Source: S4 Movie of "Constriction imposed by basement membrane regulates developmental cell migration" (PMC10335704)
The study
The authors alter the basement membrane that encases the Drosophila egg chamber and film the border cells, a small cluster that moves between the nurse cells towards the oocyte.

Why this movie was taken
To change the basement membrane only locally. mirrGal4 drives expression only in a central region of the follicle cell layer ("mirr region"). Top: control, tslGFP; mirrGal4, with the region marked by red brackets. Bottom: tslGFP; mirr>EHBP1mCh, overexpressing mCherry-tagged EHBP1 (red) there, an approach known from earlier work to increase collagen IV fibril deposition and basement membrane stiffness. tslGFP (green) labels border cells and a group of posterior follicle cells. Ex vivo cultured egg chambers, confocal z-stacks; the methods give one stack every 3 to 4 min. The printed clock, in the bottom panel, runs from 00:00 to 06:00 h over 121 frames (about 3 min per frame). The top panel is blank in the last frame; the paper does not explain this. Scale bars 20 µm.

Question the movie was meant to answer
How do border cells move in front of and within the mirr region in each genotype?

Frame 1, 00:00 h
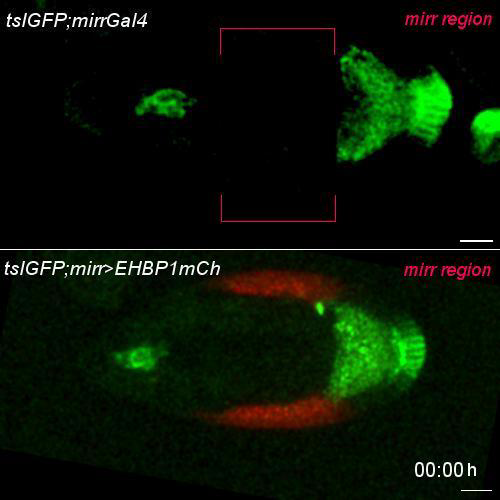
The egg chamber is a germline cyst, made up of nurse cells and an oocyte, wrapped in follicle epithelium with a basement membrane on its outer face. Border cells form at the anterior tip, detach, and squeeze between the nurse cells toward the oocyte, guided, as other work shows, by oocyte-derived ligands and adhering to nurse cells through E-cadherin. On this route they have no direct contact with the basement membrane. A locally stiffened membrane would therefore have to act indirectly, probably by confining the nurse cells and changing the forces they exert on the cluster. The test is whether the cluster changes pace as it approaches and then enters the mirr zone.

Both clusters are now in the anterior nurse cell territory, outside that zone. The control cluster is elongated, with a thin extension toward the oocyte, about 15 µm short of the bracketed region. The other is more compact, with short projections at both ends, and starts farther away, so raw arrival times will not be comparable. EHBP1-mCherry flanks the nurse cells on both sides and ends near the oocyte's anterior edge, confirming local expression; collagen and stiffness are not visible here. The posterior follicle cells carry strong tslGFP, while the granular signal just anterior to them lies in the oocyte's position and may include yolk autofluorescence.

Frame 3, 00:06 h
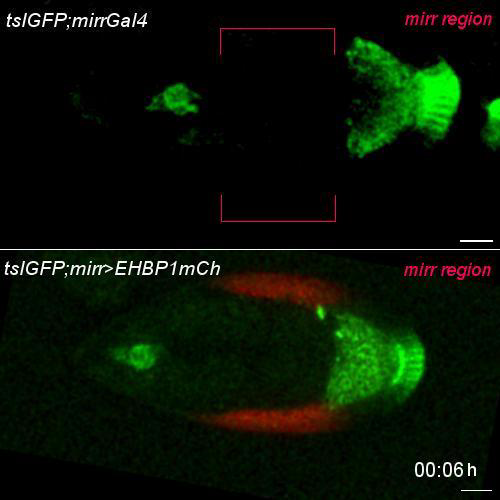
Both clusters are remodelling their protrusions more than they are travelling. Border cells probe between nurse cells with short-lived, actin-driven extensions, and in other work only those that gain E-cadherin grip and guidance signalling pull the group forward. The control cluster has gone from elongated to rounder, with a forked front and a tapering rear, as if the cells had gathered toward the middle. Most of its apparent advance is not migration: the posterior follicle cells moved the same way by about 5 µm, so the whole chamber drifted, leaving the cluster body a net gain of perhaps 2–3 µm. Because the brackets stay fixed, the distance I gave to the mirr region is only approximate, and pace is better judged against the posterior cells.

The EHBP1 cluster gained at most about 2 µm. Its forward projection has faded, probably by retracting or leaving the focal volume, while the rear tail persists. Both remain anterior to the zone, so local stiffening is not yet tested.

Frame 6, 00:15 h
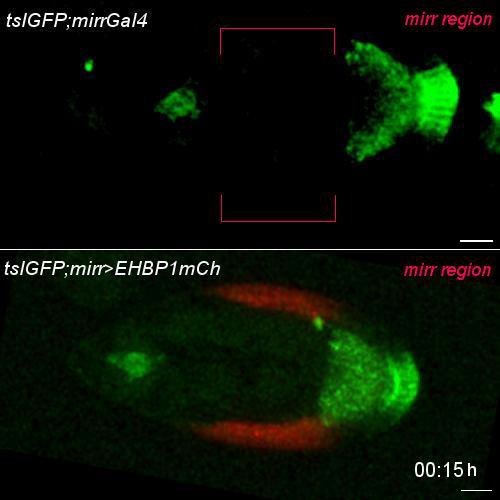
Both clusters are still cycling protrusions without sustained travel. In the control, the border cells mainly draw in their rear: the trailing tail shortens by about 5–6 µm, mostly in the last few minutes, while the front holds its place and its small prongs come and go. The body gains only about 2 µm on the posterior follicle cells. A trailing cell losing grip on the nurse cells and being pulled in by actomyosin contraction would fit, though no adhesion or myosin marker is shown.

The EHBP1 cluster makes no measurable headway. Its apparent backward and sideways shift comes largely from the chamber, since the posterior cells and both EHBP1-mCherry flanks drift and tilt too. A faint forward projection has reappeared while the tail remains, so the earlier loss was temporary, though a focal shift could contribute. Both clusters are still anterior to the mirr zone, so this pause cannot be assigned to contact with the altered region.

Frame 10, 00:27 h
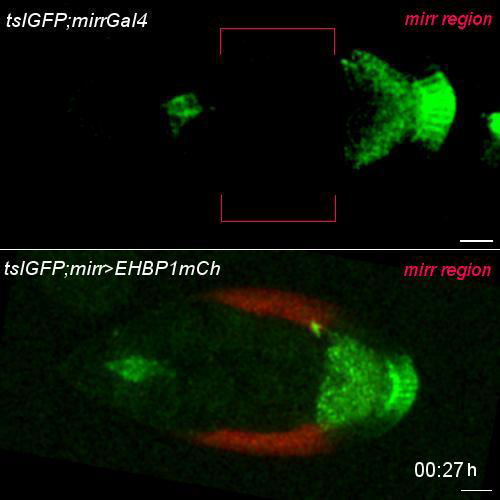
The control border cells now make slow headway, while the EHBP1 cluster extends at its front without bringing its body along. Measured against the posterior follicle cells, the control cluster gains about 4 µm in 12 min, partly hidden by the chamber drifting the other way. It first rounds up, then sends out a sideways extension, and a small tslGFP speck appears some 5 µm ahead and stays there. The speck is probably the tip of a protrusion too thin to trace, probing between nurse cells. Rounding before re-extending would fit contraction followed by renewed, actin-driven probing, though no cytoskeletal marker is shown.

The EHBP1 cluster becomes more spindle-shaped as its faint forward projection lengthens gradually by roughly 5–7 µm, while the body advances 1 µm or less. The protrusion may not yet grip well enough to pull the group.

Both clusters remain anterior to the mirr zone, so this difference precedes entry and cannot yet be credited to local stiffening.

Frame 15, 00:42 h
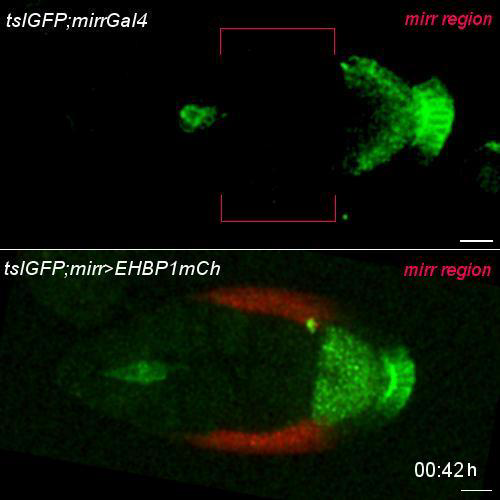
Both clusters have switched from probing to travelling. In the control, the border cells first draw in the sideways extension seen at 00:27, then advance steadily from about 00:30, gaining roughly 9 µm on the posterior follicle cells. The tslGFP speck fades out around 00:36 and returns some 5 µm ahead at 00:39, which suits a protrusion tip near the detection limit. It now lies just inside the bracketed region, with the cluster body about 3 µm short. Losing a competing side protrusion probably lets traction concentrate at the front, as guidance signalling and cell–cell communication do in other work.

The EHBP1 cluster gains about 6–8 µm once chamber drift is subtracted, so its forward projection now appears to grip. Its rear tip moves only about half as far as the front, so the group stretches: the front pulls while the rear probably stays attached. Its thin projection is nearing the axial level where EHBP1-mCherry begins, but the body is still outside. Ahead of the zone, the two clusters now advance at similar rates.

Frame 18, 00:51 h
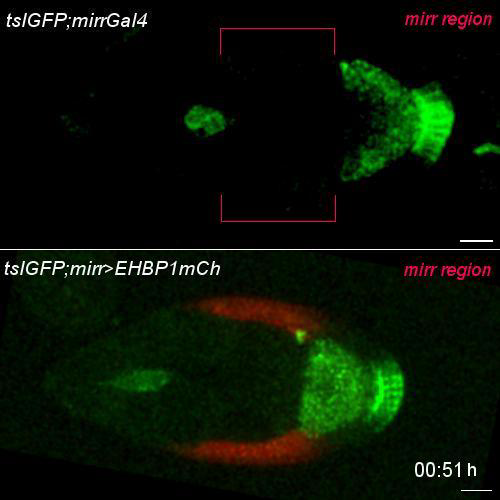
Both border cell clusters keep travelling, and the control is just starting to enter the mirr region. Its body gains about 4–5 µm on the nearly stationary posterior follicle cells. The front advances roughly twice as far as the rear, placing it about 3 µm inside the brackets with most of the group still outside. The tslGFP speck drops out and then reappears faintly ahead, as expected if a thin protrusion is probing between nurse cells near the detection limit.

The EHBP1 cluster looks almost stationary only because its chamber drifts the opposite way; against the posterior cells it gains about 6–7 µm. The rear, held back earlier, now follows, while the forward projection disappears and the body reaches nearly where its tip had been. The group has probably released its rear grip and pulled itself up to its leading protrusion, although focus could hide a thin extension. It is now at the edge of the EHBP1-mCherry zone without any slowing, so the effect of being inside remains untested.

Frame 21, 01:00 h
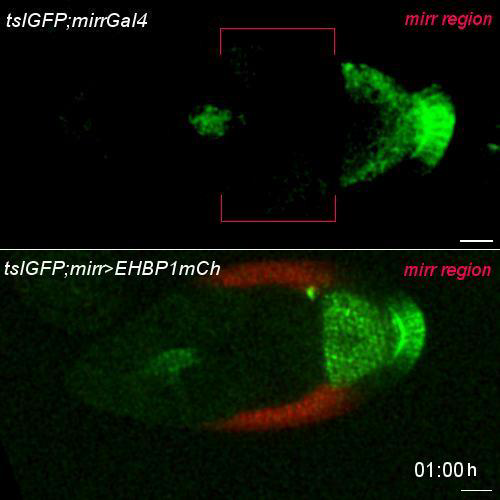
Both border cell clusters keep migrating, and the control is now partly inside the mirr region. Its body gains about 3 µm on the nearly stationary posterior follicle cells, putting the front some 6 µm past the bracket edge with about three-quarters of the group still outside. The distant tslGFP speck becomes a short streak almost joined to the cluster's forked front at 00:57, then reappears as a speck farther inside the zone, which strengthens the reading of a thin protrusion exploring between nurse cells.

The EHBP1 cluster gains about 4–5 µm once the chamber's abrupt shift and tilt after 00:57 is subtracted. Its rear advances about twice as far as its front, so the long tail shortens and the group compacts, probably by rear release and contraction. A faint sideways extension appears last; it could be a new competing protrusion, but the tilt may have exposed a different view. The front remains at the EHBP1-mCherry boundary, so neither genotype yet reveals a clear entry effect.

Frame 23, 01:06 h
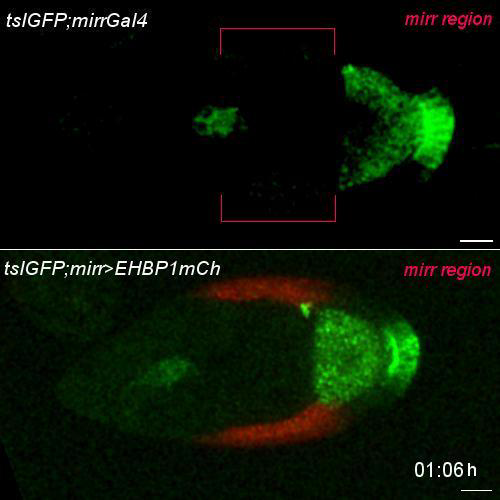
The control border cells are pulling themselves up to their leading protrusion as they enter the mirr region. The forward tslGFP speck briefly connects with the cluster body at 01:03, then hardly moves while the front closes in on it. This further supports the protrusion-tip reading. Measured against the posterior follicle cells, the front gains about 5 µm and the rear about 4 µm, so roughly two-fifths of the cluster is now inside and its length is hardly changed. The cells probably gain traction at the front and release at the rear almost together, and entry has not slowed them.

The EHBP1 cluster appears to stay put, but its chamber drifts anteriorly by about 4 µm, leaving a real gain of roughly 2–3 µm. Its faint sideways extension is gone by 01:06 and the body becomes a compact oval, probably through retraction, though continuing tilt could contribute. Its front is still only at the diffuse anterior limit of EHBP1-mCherry, so the effect of local stiffening remains untested.

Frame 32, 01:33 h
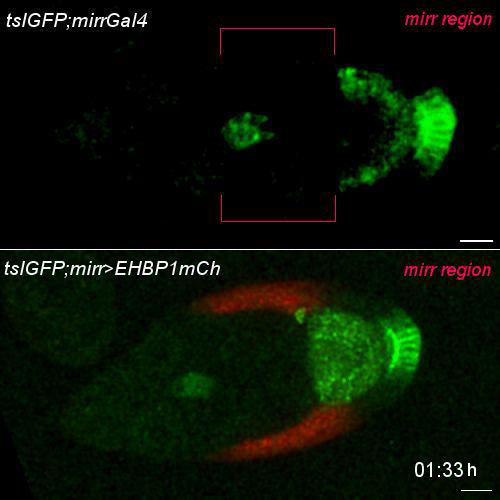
The control border cells have now brought the whole group into the mirr region, with no entry slowdown. Against the posterior follicle cells, the body gains about 16 µm in 27 min, roughly 0.6 µm/min. From 01:12 to 01:18 the rear of the body holds still while the front reaches about 10 µm farther, stretching the cluster. The rear then follows by about 12 µm by 01:30, trailing a thin tail that is last seen at 01:27, and the group shortens. This suggests front traction against a gripping rear, followed by release and probably actomyosin contraction. The front is repeatedly forked, still probing between nurse cells.

The EHBP1 cluster gains about 15 µm, at a similar rate, with most of it by 01:24. Its rear advances about twice as far as its front, so the oval becomes compact and nearly round, with no clear leading protrusion at 01:33. Its front now lies several micrometres past the diffuse anterior limit of EHBP1-mCherry, although the chamber's continuing tilt blurs that boundary. Entry has only begun, so rounding could be ordinary compaction rather than an effect of local stiffening.

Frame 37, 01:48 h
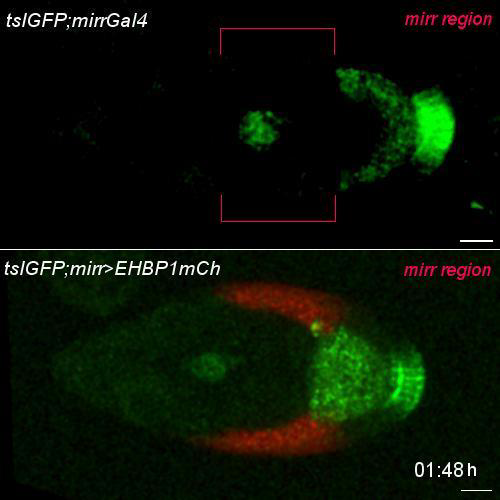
Both border cell clusters keep migrating at similar rates, so the EHBP1 group's entry into its modified zone has not produced a clear slowdown. Against the posterior follicle cells, the control body gains roughly 9 µm in 15 min. Its front forks and reshapes, a thin rear tail shows only briefly at 01:42, and the group ends rounder, its rear now about 11 µm inside the brackets. The border cells are probably still trading probing extensions for traction on nurse cells, drawing in the rear as they go.

The EHBP1 cluster gains about 10 µm, mostly before its chamber tilts abruptly at 01:48. More than half of it now appears to lie beyond the diffuse anterior EHBP1-mCherry limit, though only its front has reached the strongly expressing part. It remains compact, but a faint forward projection is visible from 01:42, so the border cells can still protrude there; this weakens any reading of the earlier rounding as a lasting response to stiffening. If confinement by the nurse cells matters, it may show only farther inside.

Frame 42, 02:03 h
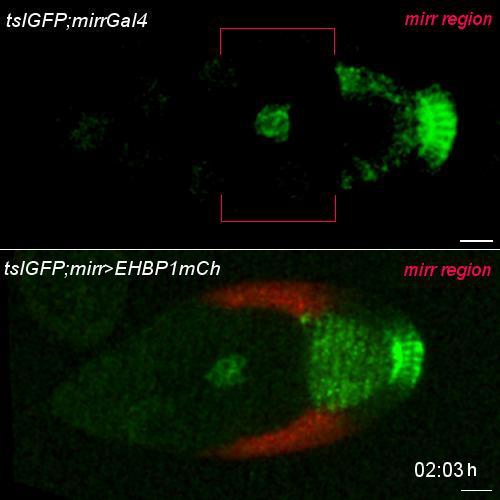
The EHBP1 border cell cluster is now travelling inside its modified zone without slowing, so first contact with that region has not blocked it. Against the posterior follicle cells and the oocyte's front edge, its body gains about 10–12 µm, slowly at first and then faster after 01:51, although chamber rotation makes this less certain. Its rear now lies about at the diffuse anterior EHBP1-mCherry limit, so nearly the whole group is inside. The forward projection lengthens at 01:51, then the outline becomes angular with short prongs: the cells are still probing, probably finding enough E-cadherin grip on nurse cells to advance.

The control gains about 6–8 µm, its rear moving more than its front, leaving a compact group near mid-zone. Rear release with actomyosin contraction would fit.

The EHBP1 group is thus at least as fast, but only at shallow depth. If stiffening acts by confining the nurse cells, its effect may emerge deeper, or be too small to resolve here.

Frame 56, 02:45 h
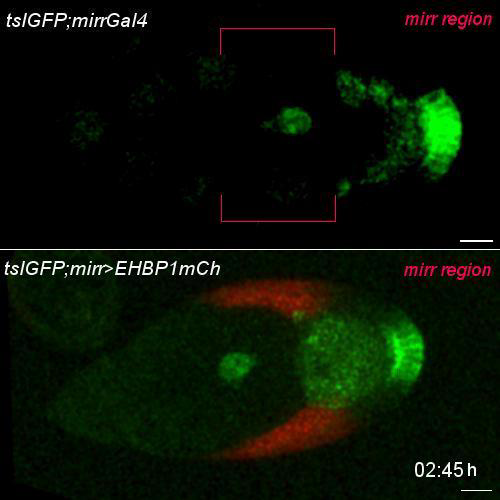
Both border cell clusters change from travelling to near-stalling inside the mirr region, but at very different depths. Against the posterior follicle cells, the control gains about 7–8 µm by 02:18, then only 2–3 µm by 02:45, with its centre some 45 µm into the 70 µm bracketed zone. The EHBP1 group gains about 5 µm by 02:15 and then almost nothing. It stops just after becoming enclosed: its rear is barely past the diffuse EHBP1-mCherry limit and its centre only about 13 µm inside.

Both groups are rounded without a stable leader. The control's outline frays and re-forms, ending with a short rear tail, while the EHBP1 group briefly points a blunt extension forward at 02:30, then becomes a compact oval. In other work, rotating clusters advance slowly although their cells stay motile (PMC5382290); that may happen here, though individual cells are not resolved.

The EHBP1 front is about 30 µm from the oocyte, whose own front edge is creeping toward it. The control pauses too, so a slowdown alone need not mean stiffening, but stopping so near the zone's anterior edge fits it better.

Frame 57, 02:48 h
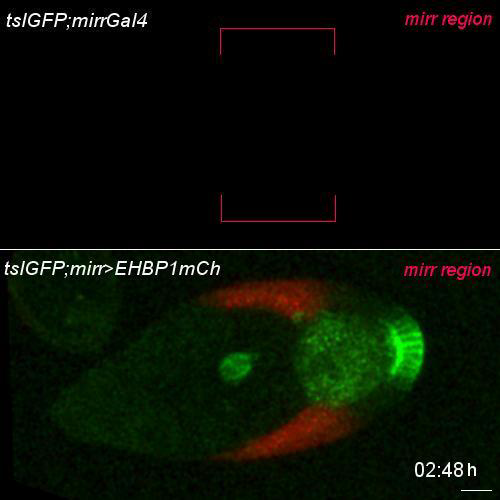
The EHBP1 border cells remain stalled in the anterior part of their modified zone but are still probing toward the oocyte. The cluster body gains no measurable distance on the posterior follicle cells, while a short, thin extension becomes clearer at its front. It is probably an actin-driven protrusion that has not yet gripped the nurse cells well enough to pull the group. The oocyte's front edge continues to approach. Having moved about 22 µm away from the posterior follicle cells since the start, almost steadily, the oocyte is probably growing, so part of the gap is closing without any border cell movement; the small jump within these 3 min is too fast for growth and may be focal.

The control gives no information now: its border cells and strong posterior follicle cells vanish together, which means the image is missing, not that tslGFP was lost. Its group was last seen pausing well past the middle of its zone, so unless the recording returns, its resumption cannot be compared with the EHBP1 group's.

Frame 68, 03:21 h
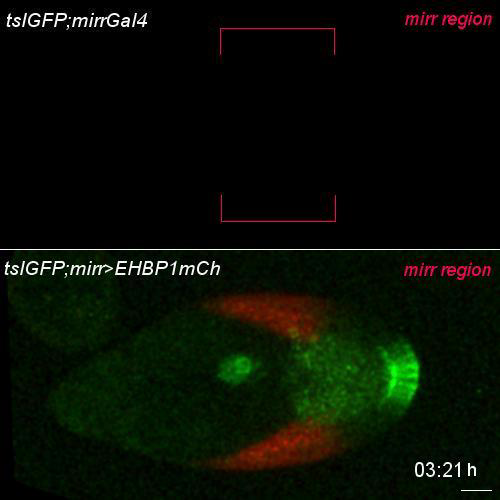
The EHBP1 border cells stay nearly stalled in the anterior third of their modified zone, still probing toward the oocyte but turning little of that into travel. Against the posterior follicle cells, which drift anteriorly, the body gains only about 3–4 µm in 33 min, roughly 0.1 µm/min compared with about 0.6 during entry. The thin forward extension shrinks as the group rounds up by 03:00. A broader one then grows from 03:06 to 03:15, stretching the cluster, and is mostly withdrawn by 03:21. The cells have therefore not lost the ability to protrude; probably their grip on the nurse cells is too weak, or resistance ahead too great, to bring the body along. In other work, stiffer nurse cells delay border cells (PMC8547955), so confinement by a stiffened membrane could act this way, but so could ordinary mid-route shuffling.

The oocyte's front edge gains another few micrometres, narrowing the gap from its own side and most likely by growth.

The control remains blank, so its recording may simply have ended. Its last-seen pause was too short to match this one, leaving the prolonged stall without a control.

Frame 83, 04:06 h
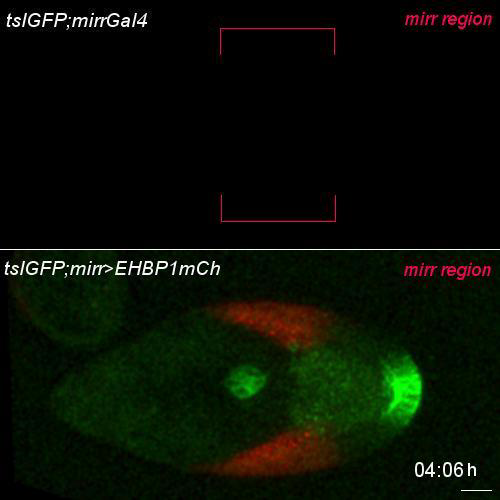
The EHBP1 border cells take one short step forward and then stall again, about as slowly on average as before. Against the posterior follicle cells, the body gains roughly 4–5 µm in 45 min, nearly all of it by 03:30, when the group reaches about where its fading extension had ended. At least some of these protrusions therefore do seem to gain traction.

From 03:30 to 03:42 the front trades a forked edge for a single short prong, which is drawn in as the group rounds up by 04:00. The darker patches within the tslGFP signal rearrange, which would fit cells tumbling or exchanging places, though chamber tilt could alter them too.

The group's front has now reached about the middle of the EHBP1-mCherry zone, roughly 20 µm from the oocyte. The oocyte's front edge, which had been creeping forward, no longer does so, although its fading signal makes that edge harder to place. Repeated probing without sustained travel fits greater resistance from nurse cells confined by stiffer membrane, but with the control still blank, ordinary late shuffling cannot be excluded.

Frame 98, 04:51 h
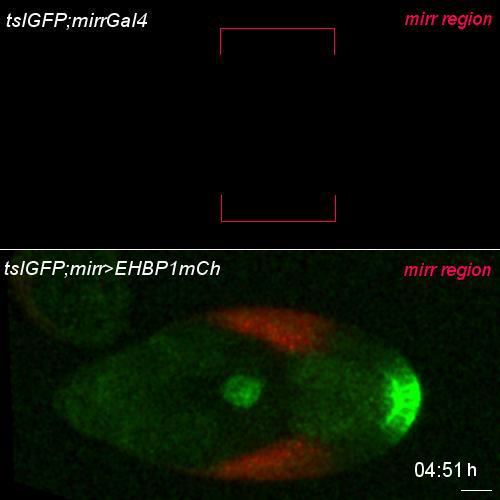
The EHBP1 border cells are now fully stalled about a third of the way into their modified zone: they keep probing but gain nothing. Against the posterior follicle cells, the body makes no headway in 45 min and may even slip back about 2 µm, near the limit of measurement. Its larger sideways shift is shared by the whole chamber.

A short, pointed extension forms at one corner of the front, angled obliquely toward the oocyte, at 04:12. It is gone by 04:15, back by 04:21, lost again at 04:33 and longest at 04:36, then shrinks to a blunt corner by 04:51. The cells thus seem to extend and retract repeatedly from the same place, each attempt lasting about 3–12 min, without pulling the group along. A small focal shift could also hide a thin tip. A fixed site of probing suggests that polarity toward the oocyte persists while grip on the nurse cells is too weak, or resistance ahead too great. The front remains roughly 20 µm from the oocyte.

Nurse cells confined by a stiffer membrane could supply that resistance, but declining health in culture would also fit, and the blank control cannot separate the two.

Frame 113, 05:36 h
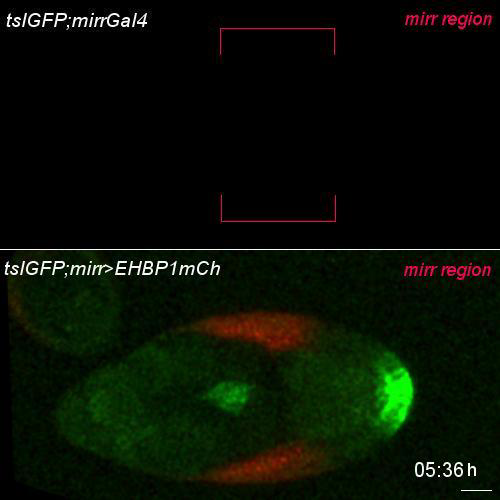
The EHBP1 border cells remain stalled about a third of the way into their modified zone, and they now draw out at both ends instead of only toward the oocyte. The compact group sends a thin extension obliquely toward the oocyte from about 05:03, longest near 05:15–05:18, which shortens to a blunt corner by 05:30 without pulling the body along. A pointed rear grows over the same minutes, already visible by about 05:12 and sharper by 05:27, and it is still there at 05:36, leaving the cluster angular. Measured against the posterior follicle cells, which drift anteriorly, the body gains nothing and may slip back 2–3 µm, though chamber tilt limits that estimate.

The cells can evidently still protrude, so the stall probably reflects poor grip or resistance ahead. The tail could be a trailing cell still adhering to nurse cells or a rearward protrusion; in other work, rear protrusions increase when guidance signalling or cell–cell coordination weakens. Confinement by a stiffened membrane remains plausible, but prolonged culture could contribute, and the control is still blank.

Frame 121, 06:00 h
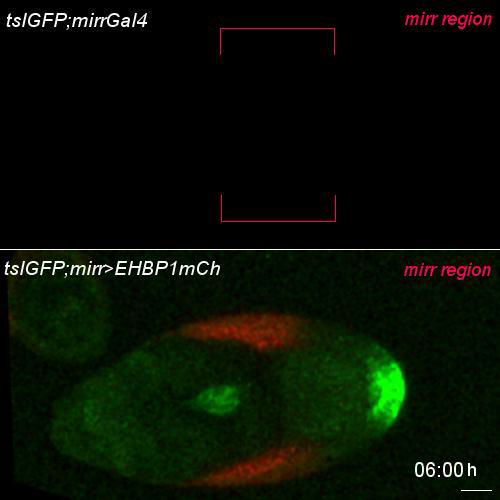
The EHBP1 border cells end the recording still stalled about a third of the way into their modified zone, having never reached the oocyte. Their apparent backward movement is mostly chamber drift: against the posterior follicle cells the body slips 1–2 µm, and against the EHBP1-mCherry flanks essentially not at all. The pointed rear shrinks briefly at 05:42, then returns and is still present at 06:00, while a faint forward prong comes and goes between 05:51 and 05:57. The cells are still remodelling, and tslGFP remains strong, so gross cell death is an unlikely cause.

This group entered at a normal pace, then gained about 9 µm in brief steps between 02:45 and about 04:15 and lost most of it again relative to the posterior cells, leaving almost no net advance in over 3 h. Resistance from nurse cells confined by stiffer membrane fits, since the border cells lie away from the membrane itself. However, collagen, stiffness and force are not shown, and the control was last seen pausing inside its own zone, so culture decline or ordinary late slowing remains possible. The gap to the oocyte has widened to roughly 25–30 µm, although the oocyte's edge is diffuse.

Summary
Border cells move as a cluster between nurse cells toward the oocyte by extending protrusions, gripping neighbours and drawing in their rear. In other work this depends on oocyte ligands, E-cadherin and actomyosin, and stiffer nurse cells hinder it (PMC8547955). The basement membrane is out of their reach on this route, so stiffening it probably acts through nurse cells that it confines.

Until about 00:30 both clusters mostly probed, the control gaining more ground. From 00:42 to 01:48 each advanced about 39 µm relative to the posterior follicle cells, roughly 0.6 µm/min. The control began entering its mirr region near 00:51 and was fully inside by 01:33. The EHBP1 cluster began entering between about 01:15 and 01:33, by the faint limit of EHBP1-mCherry, and was nearly all inside by 02:03. Both slowed after about 02:15. The control was last seen at 02:45, well past the middle of its zone. The EHBP1 cluster, only about 13 µm in at that time, kept protruding, gained about 9 µm by 04:15, then lost most of it relative to the posterior cells. It ended about 25–30 µm from the oocyte at 06:00.

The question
The movie answers it partly. In front of the mirr region, once travelling, both genotypes moved at similar speed, so the EHBP1 cluster had no general migration defect. Neither slowed at entry. Within the region they differed: the control's centre covered its first 41 µm in about 70 min at 0.6 µm/min, whereas the EHBP1 cluster kept that pace for only about 20 µm, then fell below 0.1 µm/min and never got its centre past the anterior third or so. This fits local stiffening hindering migration.

The control had also slowed by 02:45, and its panel is blank from 02:48, so it is never seen leaving. Controls in the study's other movies vary: a mirrGal4 one (S14) gained only about 15 µm in 84 min and then stalled for an hour, nearly 30 µm from the oocyte, while a tjGal4 one (S3) covered about 118 µm in 2.4 h. With one egg chamber per genotype and no collagen or stiffness readout, the movie supports a region-specific slowdown without proving its cause.

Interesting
1. The stalled EHBP1 cluster keeps protruding, repeatedly from the same front corner between 04:12 and 04:48, and from about 05:12 it also points rearward. Protrusion seems uncoupled from traction, through resistance, weak grip or fading guidance. I am fairly sure of the behaviour, unsure of its cause. Imaging E-cadherin tension and Rac activity, or softening the membrane with collagenase mid-stall, would help.

2. In both genotypes the front often advances before the rear catches up, most clearly in the control from 01:12 to 01:30. Rear release may limit speed. I am moderately sure; myosin imaging and local myosin inhibition at the rear would test it.

3. In the EHBP1 chamber, the oocyte's front edge moves steadily, roughly 25 µm farther from the posterior follicle cells by about 03:15, then stops advancing. The mirrGal4 control of S14 shows a similar shift, so oocyte growth is likelier than focus or tilt. Part of the final approach may thus be the oocyte coming to the border cells, and the later halt could mean that growth ends or culture fails. Confidence is moderate for growth and low for the halt, because the oocyte signal fades; membrane-labelled volumetric imaging in both genotypes would decide.

